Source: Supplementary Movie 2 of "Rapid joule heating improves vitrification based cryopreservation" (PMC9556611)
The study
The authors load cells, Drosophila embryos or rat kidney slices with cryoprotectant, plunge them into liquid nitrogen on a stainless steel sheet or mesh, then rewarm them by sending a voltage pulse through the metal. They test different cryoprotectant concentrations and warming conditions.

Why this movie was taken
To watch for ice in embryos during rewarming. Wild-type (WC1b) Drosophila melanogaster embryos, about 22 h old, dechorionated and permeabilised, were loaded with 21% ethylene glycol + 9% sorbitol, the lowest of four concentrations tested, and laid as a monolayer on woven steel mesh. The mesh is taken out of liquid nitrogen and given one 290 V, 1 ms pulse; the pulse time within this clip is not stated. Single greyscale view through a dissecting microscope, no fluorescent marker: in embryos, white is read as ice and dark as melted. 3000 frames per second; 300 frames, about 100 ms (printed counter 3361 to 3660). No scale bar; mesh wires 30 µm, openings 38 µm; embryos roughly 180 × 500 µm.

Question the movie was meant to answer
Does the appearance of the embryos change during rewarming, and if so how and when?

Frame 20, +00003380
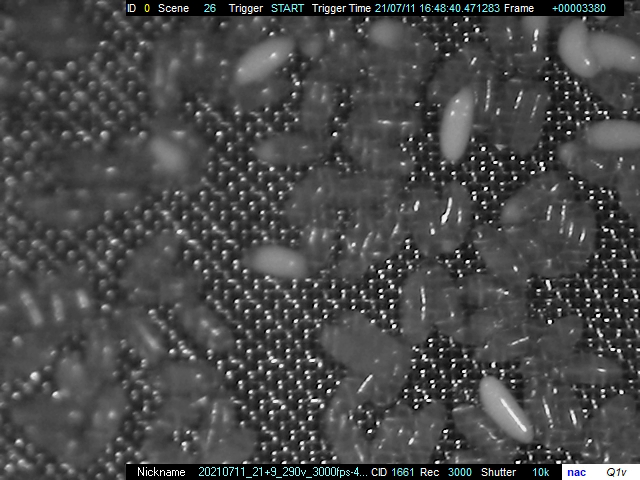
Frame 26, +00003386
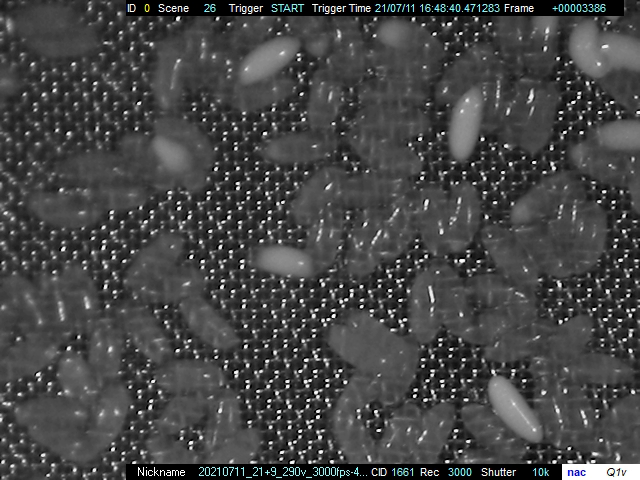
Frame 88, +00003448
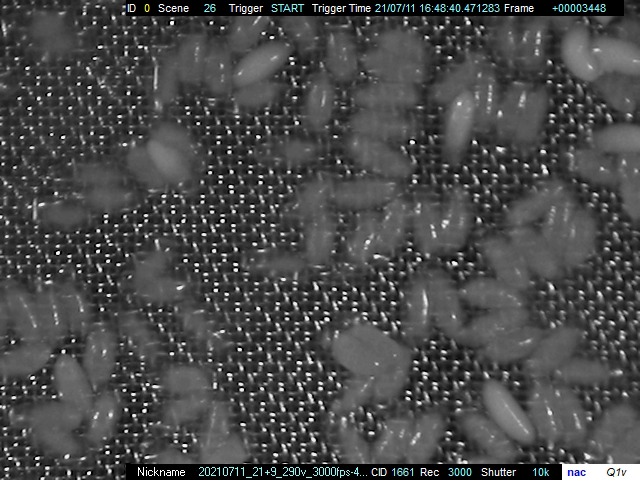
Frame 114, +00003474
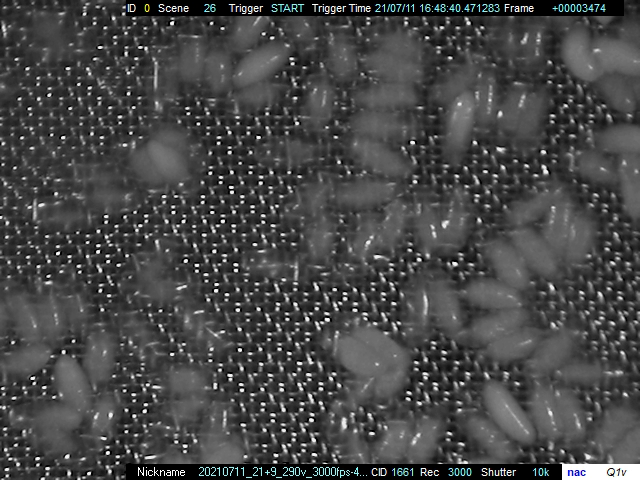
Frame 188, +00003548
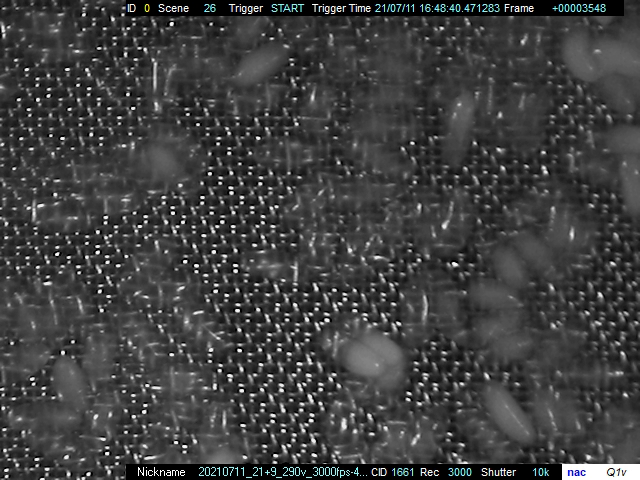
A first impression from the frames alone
Translucent embryos turn pale before they clear, so ice probably forms or coarsens during millisecond-scale warming. Seen: tissue that starts grey pales from about frame 55 to 90, hides the mesh, then becomes nearly transparent, mostly by about frame 163. The kymograph shows tissue above the upright icy embryo paling around frames 60 to 110 and then darkening, while the icy embryo itself only fades. Opposite changes in neighbours argue against lighting. Known: glass warmed too slowly can devitrify, and fine ice can coarsen. Inference: much of the apparently ice-free population was warmed too slowly for this weak cryoprotectant mix. Clear embryos before the pulse therefore cannot be taken as safely vitrified through warming. Which of the two ice processes acts is unresolved.

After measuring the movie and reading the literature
Clear frozen embryos whiten briefly while thawing
Parts of many fly embryos that look clear when frozen turn pale for tens of milliseconds after a very fast warming pulse and then clear again, most likely because ice forms or coarsens before melting; the source paper already reports and plots this.

What cannot be tested comes first. The clip has no diffraction or temperature record, so that the pale material is ice, and which ice process acts, is inference. The two stronger mixes, where paling should be absent, have no posted movie.

What is seen: the mesh jolts at frame 13-14, taken as the pulse, and shakes until about frame 50-60. After it settles, 82 of 174 interior translucent sites on a fixed lattice brighten by more than 5 grey levels; 67 stay level and 25 fall. Only 2 of 68 bare-mesh sites brighten, and 8 of 8 icy objects fade. So many, but not most, sites pale, mostly on the right (36 of 53) and least on the left (18 of 61). Part of the rise is recovery from a dip at the pulse: 76 of 174 sites end above their earlier level, 45 below. Seven hand-placed cores, chosen by eye, all peak 26-34 ms after the jolt, and fall by frame 163. One clump of two embryos peaks near 57 ms and remains pale.

Opposite changes in neighbours rule out lighting, and flat bare mesh rules out vapour in this movie. Cores whiten more often than rims, from 12% of pixels near bare mesh to 77% deeper in, although this drops to 37% in the deepest tissue. A frozen surface film cannot be excluded from above.

Best explanation, about 88%: ice forms, or fine ice coarsens, and then melts. The authors judged the 21% group mostly not vitrified, which favours growth of existing ice; X-ray work in oocytes found coarsening modest, which does not. Left open. The paling is also later than the authors' simulated warming would suggest.

The 27% movie shows only a partial rebound under haze that raised bare mesh from 35 to 57, so it is weak support.

None of this is new. The paper states that intensity first increased and then decreased at 21% and 27%, calls it ice formation, and plots all four concentrations, n = 5. Supplementary Fig. 4a appears to show this field, captioned recrystallization/devitrification. The reader's proposed concentration test is thus done and came out as predicted. The caution that clear cells are not necessarily ice-free is shown directly in bovine oocytes.

Left over is the unevenness between embryos in one pulse: one movie, one late clump, no survival per embryo. A minor lead.

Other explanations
1. Lamp flicker or illumination: a 25-frame ripple is real, but I averaged over a period; neighbours change in opposite directions (82 of 174 up, 8 of 8 icy down, mesh 2 of 68 up). <1%.
2. Movement or refocus after the jolt: dominates frames 13-50 and causes part of the early dip (so part of the rise could be recovery from it), but 76 of 174 sites exceed their pre-pulse level and the cores go on paling to frames 93-114 with the mesh nearly still. About 4% as main cause.
3. Vapour or fog: contaminates Movie 1; in Movie 2 bare mesh is flat, 42.2 -> 41.3 over frames 50-100. About 2%.
4. Freezing of residual surface solution or frost: not separable from a top view and not tested. Against: the paling is embryo-shaped with cores above rims, and excess solution was wicked off. About 5%.
5. Cracks or bubbles: would not be expected to fade smoothly; not tested. About 1%.

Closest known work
PMC9556611 (opened; source, nearest): same movie, same claim, same two unresolved processes; it averages over embryos.
PMC11142364 (opened passages; preprint, bovine oocytes, time-resolved X-ray diffraction): oocytes ice-free after cooling almost always grow ice during warming, typically 40-80 ms from appearance to loss of rings; those with hexagonal ice gain little; oocytes can look clear while holding fine 'cubic' ice. It reports recrystallisation as modest, which counts somewhat against coarsening as the main process. Different cell, slower warming.
PMC8823201 (opened passages): high-speed video of white ice in cryoprotectant droplets during laser warming; no embryos.
PMC8065140 (opened passages): fly embryos, vitrified look transparent, crystallised white; the passages read show no imaging during warming.
Left as new: only the unplotted differences between embryos in one pulse.

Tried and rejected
All-tissue averages nearly hide the effect (70.5 -> 72.3) because rims clear while cores whiten. Block peak against pre-pulse level failed as a test: bare mesh also scored (59%) through mesh shift. A simple rule that deeper tissue whitens more holds to 35 px and fails beyond (correlation 0.36). Late peaks at x 150, y 370 and at the right border were not interpreted (glints, frame edge). Movie 1 normalisation was compromised by haze. New ice and coarsening cannot be separated by grey level, so this was not attempted. Per-embryo segmentation was not done because touching embryos are not separable before frame 80.

